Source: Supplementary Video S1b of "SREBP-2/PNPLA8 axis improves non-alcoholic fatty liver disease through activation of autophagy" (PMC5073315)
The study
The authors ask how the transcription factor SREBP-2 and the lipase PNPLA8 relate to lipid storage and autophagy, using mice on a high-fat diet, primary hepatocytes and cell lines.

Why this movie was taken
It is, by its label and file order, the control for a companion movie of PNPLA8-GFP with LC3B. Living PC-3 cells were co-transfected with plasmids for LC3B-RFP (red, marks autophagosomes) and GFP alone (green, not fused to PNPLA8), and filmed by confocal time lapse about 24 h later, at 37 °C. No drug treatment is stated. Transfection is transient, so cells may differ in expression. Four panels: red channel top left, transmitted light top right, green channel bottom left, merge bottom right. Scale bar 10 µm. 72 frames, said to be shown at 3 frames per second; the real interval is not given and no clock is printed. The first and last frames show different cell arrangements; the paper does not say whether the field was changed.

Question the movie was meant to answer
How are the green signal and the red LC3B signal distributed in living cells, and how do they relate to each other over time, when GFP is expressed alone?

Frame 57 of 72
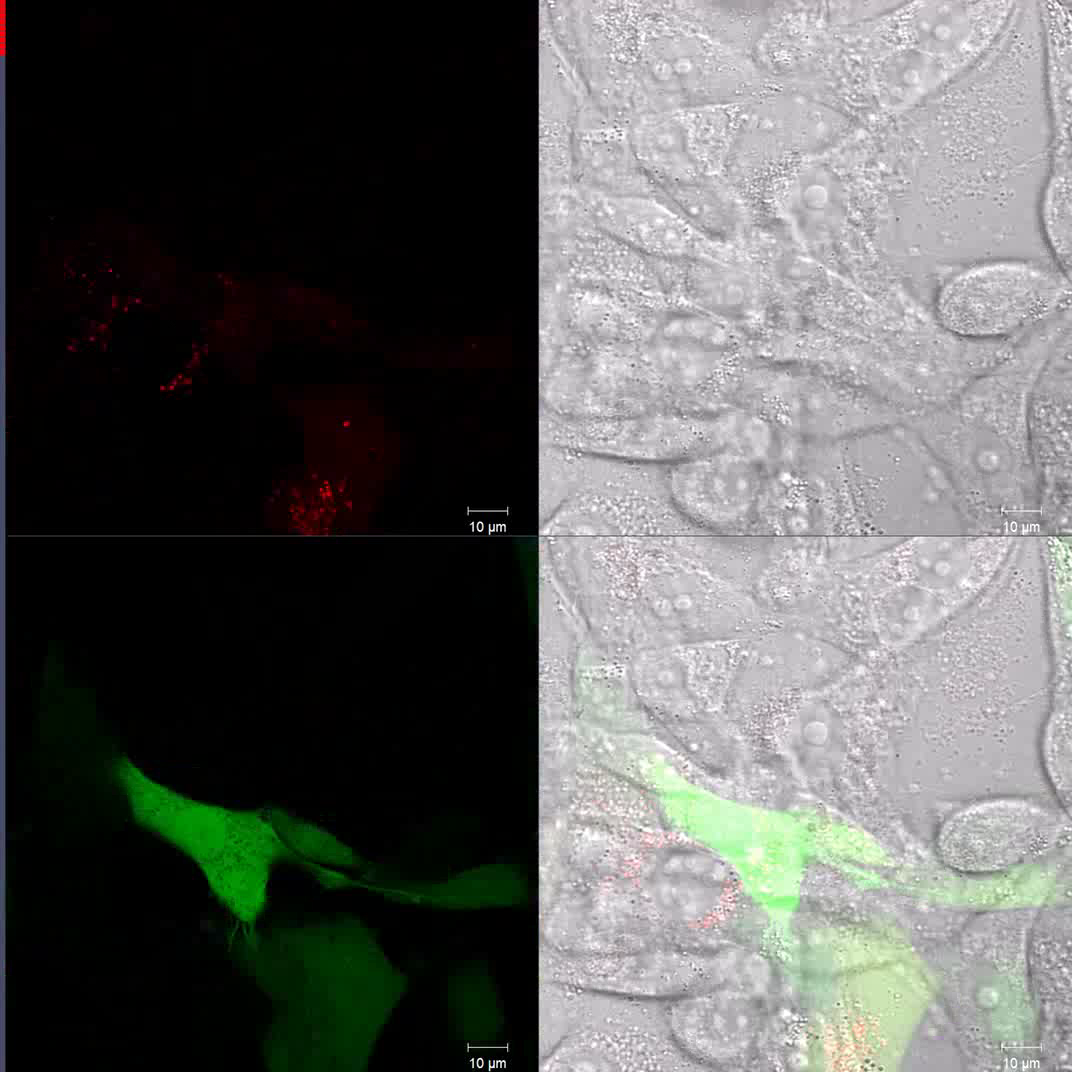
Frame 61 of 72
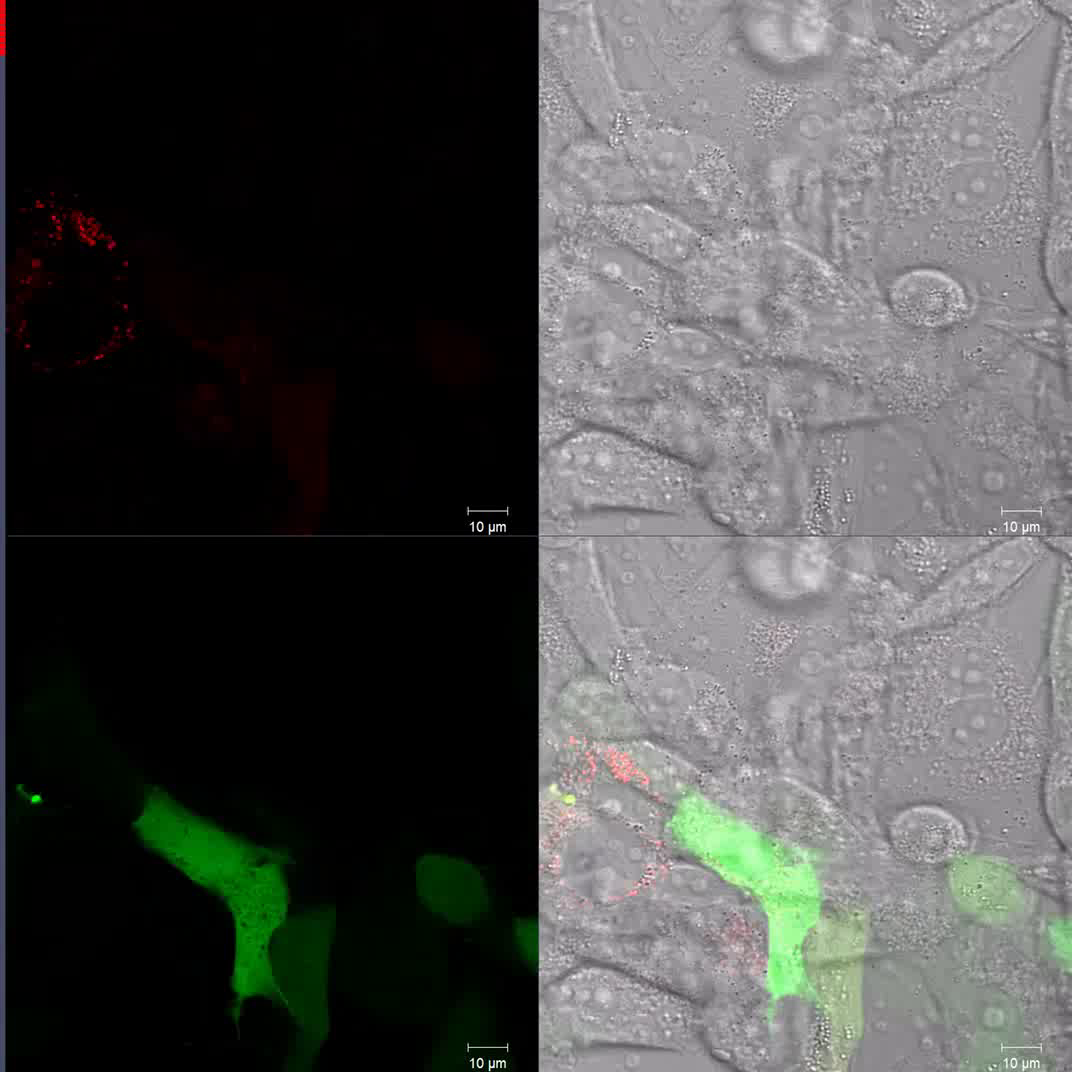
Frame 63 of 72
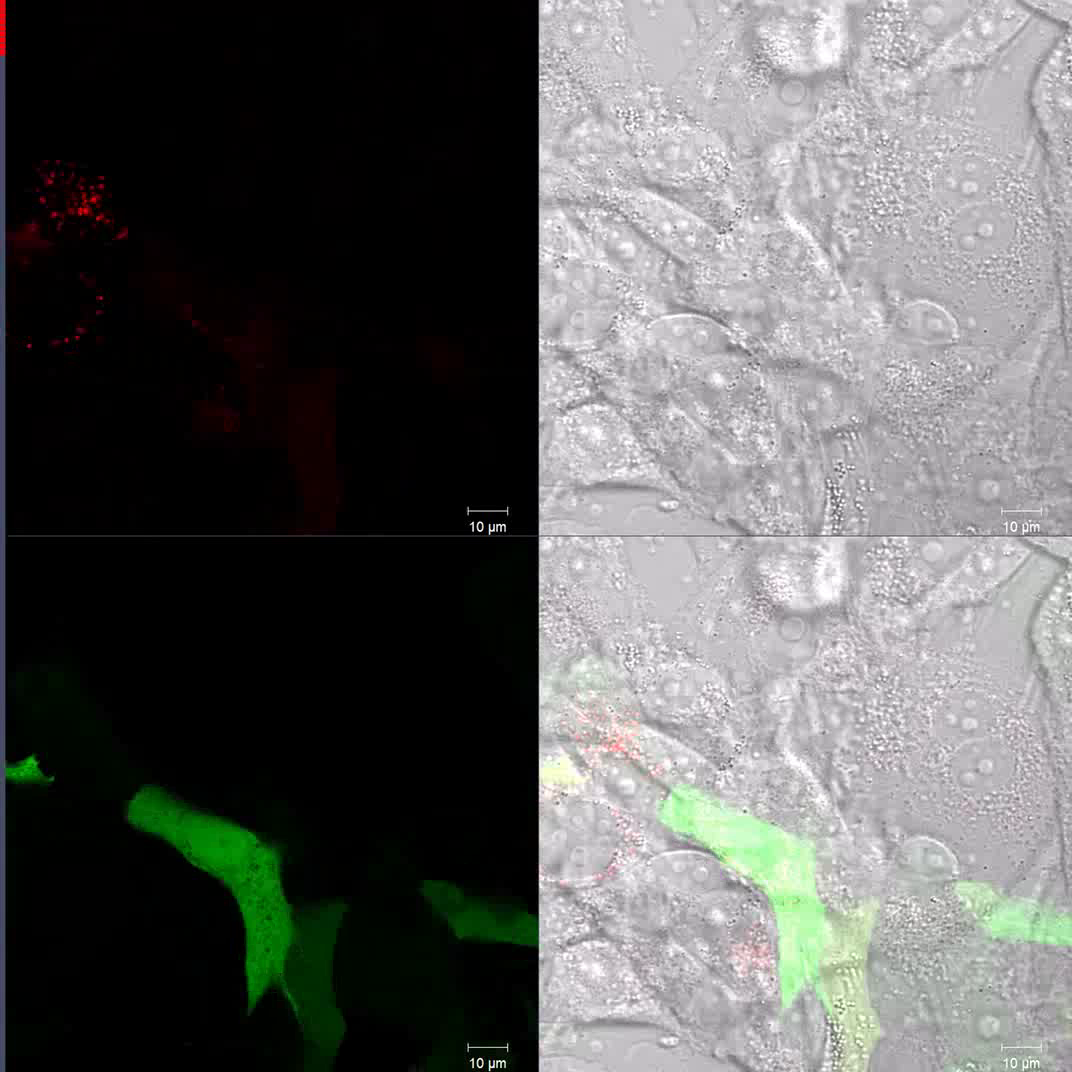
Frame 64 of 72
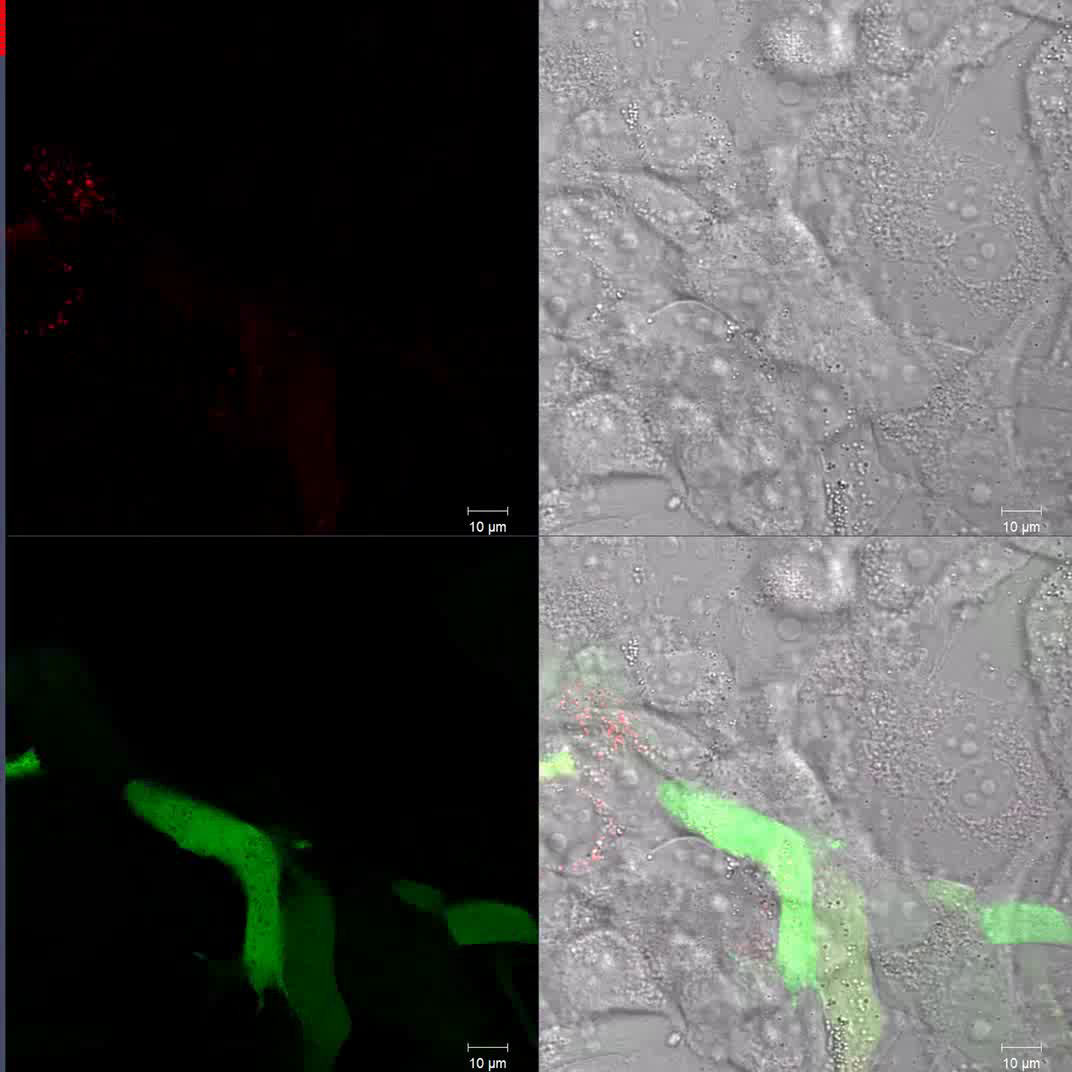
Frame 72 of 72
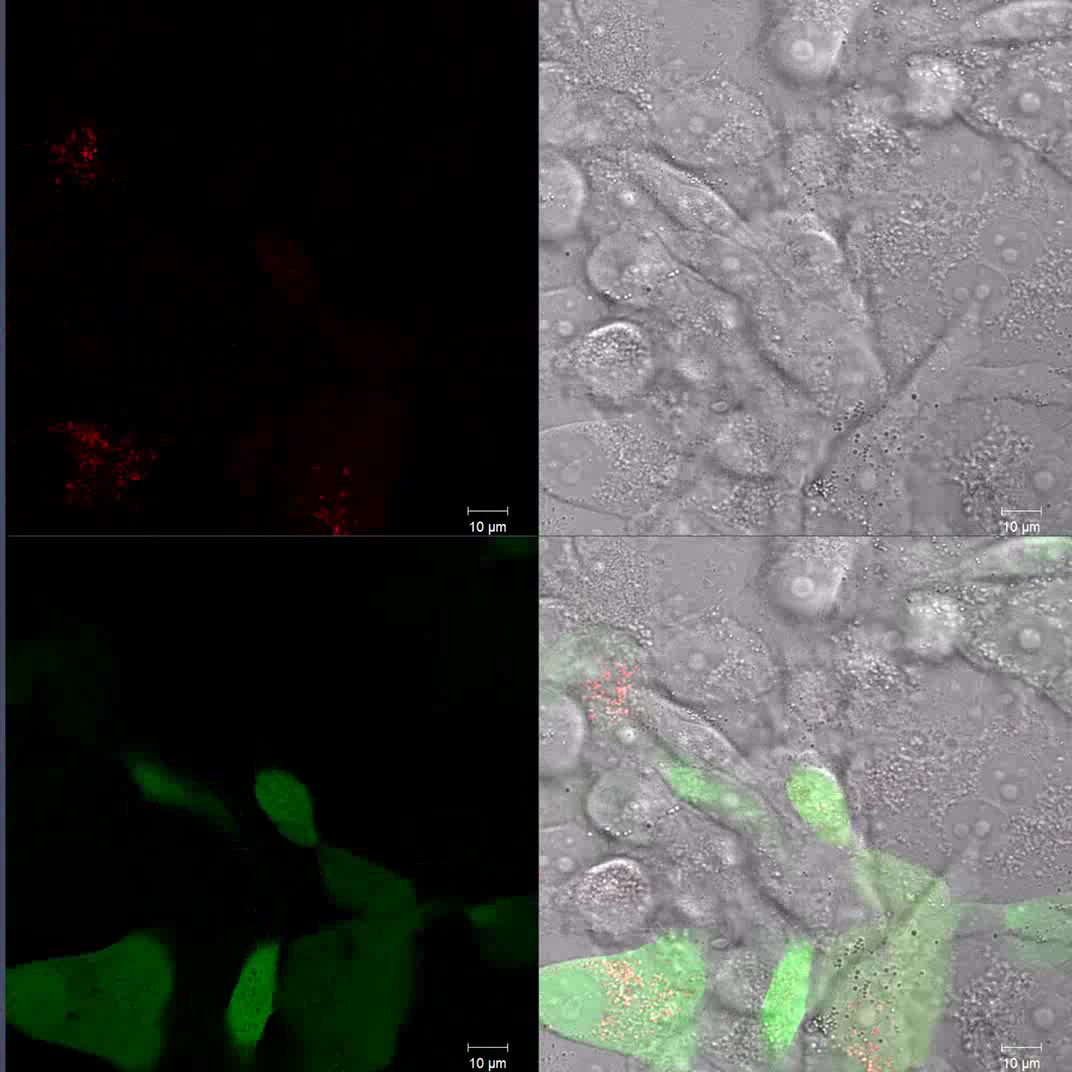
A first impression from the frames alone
An interphase cell is drawn into two GFP-equal bodies joined by a vanishing strand: possible migration-driven tearing into a nucleated and an enucleate piece. Seen: the cell is a continuous bent band at 64-65. Its bend is a thin GFP strand at 67, and two separate compact bodies are present at 69-72. GFP level is similar in both bodies when they first separate. Earlier notes place the smooth, nucleus-like GFP patch only in the upper part. No rounding comes before the split. Known: division normally follows rounding, and traction can tear migrating cells. Inference: the cell extended a limb at 57-61 while its nuclear end stayed behind among crowded neighbours, so the two ends pulled it apart. If so, the lower piece may be a sealed, motile cytoplast that inherited LC3B compartments without a nucleus. Two well-matched, apposed cells remain possible.

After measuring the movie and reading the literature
One moving cancer cell appears to tear apart
In one event, a crawling cancer cell stretches into a bent band, thins to a thread and separates into two pieces without first rounding up; a nucleus is seen in only one piece, but the tests that would prove the other has none were not possible.

First, what is missing: no nuclear dye, no depth, no clock, and one event in one cell. The nucleus test that could be run misses some nuclei.

Crawling cells normally stay whole: when two ends pull different ways, one lets go. This same PC-3 cell did so earlier, withdrawing a limb between frames 36 and 40. The second time it seems not to.

Over frames 57-63 it pushes out a new limb, with filopodia at the tip, which lengthens by about 22 µm. At 64-66 the middle thins to a thread. The weakest point between the two ends is 96, 88 and 74 grey levels, then 9 at frame 67 and 3 at frame 69, on a background near 1. The continuous strand is thus at 66, one frame earlier than first reported; a faint, beading residue lasts to 70. One object becomes two of similar size and equal GFP (110/113, 107/107, 113/107). No rounding comes before.

A bright patch, the nucleus, is found in 11 of 11 frames from 54 to 64 and in the upper piece in 3 of 3 frames from 67 to 69; it moves about 14 µm away from the limb. Transmitted light shows a nucleus with a nucleolus there. In the lower piece the same test finds none in 6 frames. But it also missed the nucleus in 3 of 26 frames of this cell and in 5 of 11 frames of a dimmer cell. A nucleolus-bearing disc lies under the lower contour at 69; at 65-66 it was at or outside the edge, so it probably belongs to a neighbour.

The best reading is that one cell was pulled into a nucleated and a probably nucleus-free piece. Single-cell origin is strong; the missing nucleus is only likely; full severing rests on one plane. Traction as cause is inferred. The upper piece dims at 70-72, and the lower one shrinks somewhat. Sealing, survival and migration of the lower piece are untested, and LC3B inheritance is hardly shown.

The companion movie cannot test this. The text, Figs 5 and 6 and the supplement pages examined do not mention it. The kind of event is known: dendritic cells with impaired retraction tear into migratory cytoplasts, and a worm leader cell without Rac signalling sheds an enucleate patch. What may be new is an example in an undrugged carcinoma cell; a nuclear marker and z-stacks would settle it.

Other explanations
1) Intact bridge outside the focal plane, cell only stretched. For: one plane; residue at 67-70; upper body later dims with lower edge gradients; the same cell drew in a limb at 36-40. Against: strand breaks into beads and reaches background by 72. About 0.2.
2) Separation of a binucleate cell, or late cytokinesis. For: near-equal sizes, thin link; the nucleus test misses nuclei; the disc under the lower contour at 69. Against: no rounding; one nuclear patch in 54-64; 0 of 6 in the lower piece; at 65-66 that disc lay at or outside the bright edge, so it probably belongs to an overlapping neighbour, not proven. About 0.17.
3) Two apposed cells with matched GFP. For: cells touch and overlap in this movie. Against: touching cells here differ in GFP with visible borders (82 vs 133 at frame 43); the limb extends progressively from one cell. About 0.1.
4) Splice, drift or display artefact. Against: gradual thinning over 64-66, no jump found. About 0.01.
Separate from the split: dimming of the upper piece at 70-72 may be focal drift, lysis or damage; these cannot be told apart.

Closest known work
PMC7265309 (opened), the nearest: dendritic cells lacking Lfc, or given nocodazole, fail to retract competing protrusions and rupture into motile pieces; more than 25% of Lfc-/- cells auto-fragment into migratory cytoplasts. Same: opposed ends part without division. Differs: perturbed leukocytes in microchannels (one legend says rupture was only seen in drug-treated cells), versus 1 undrugged, transfected carcinoma cell in crowded 2D culture.
PMC10723291 (opened): loss of Rac pathway makes the C. elegans distal tip cell fragment into a nucleated cell and an enucleate patch, shown with nuclear markers in 19/19 bifurcated gonads. Same outcome; different cell, in vivo, mutant or RNAi.
Abstract openings only, not opened: PMC13419584 (motile neutrophil cytoplasts), PMC12341899 (locomotion of enucleated cells), PMC4484459 (1-10 µm large oncosomes from blebs; this piece is larger and forms by stretching).
Left as new: a possible example in an undrugged carcinoma cell. None was found in 10 searches, which cover titles and abstracts of open papers only.

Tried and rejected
Searched for a second nucleus by local brightness: none in the lower piece (0 of 6), but the calibration showed misses, 11 of 65 other object-frames overall and 5 of 11 in one dimmer cell, so the claim was lowered. Texture alone was not trusted, since compression blocks smooth cytoplasm (lower piece at 67 gave 0.016, as low as the nucleus). Looked for a border across the band: none. Looked for a remaining bridge at high gain: beads to 70, nothing by 72. Looked for other limbs of the same cell: one at 36-39, withdrawn by 40. Checked jumps, drift, saturation. LC3B inheritance too faint to claim. Frame times not recoverable, so no speeds are given. More S1a frames viewed: not testable.

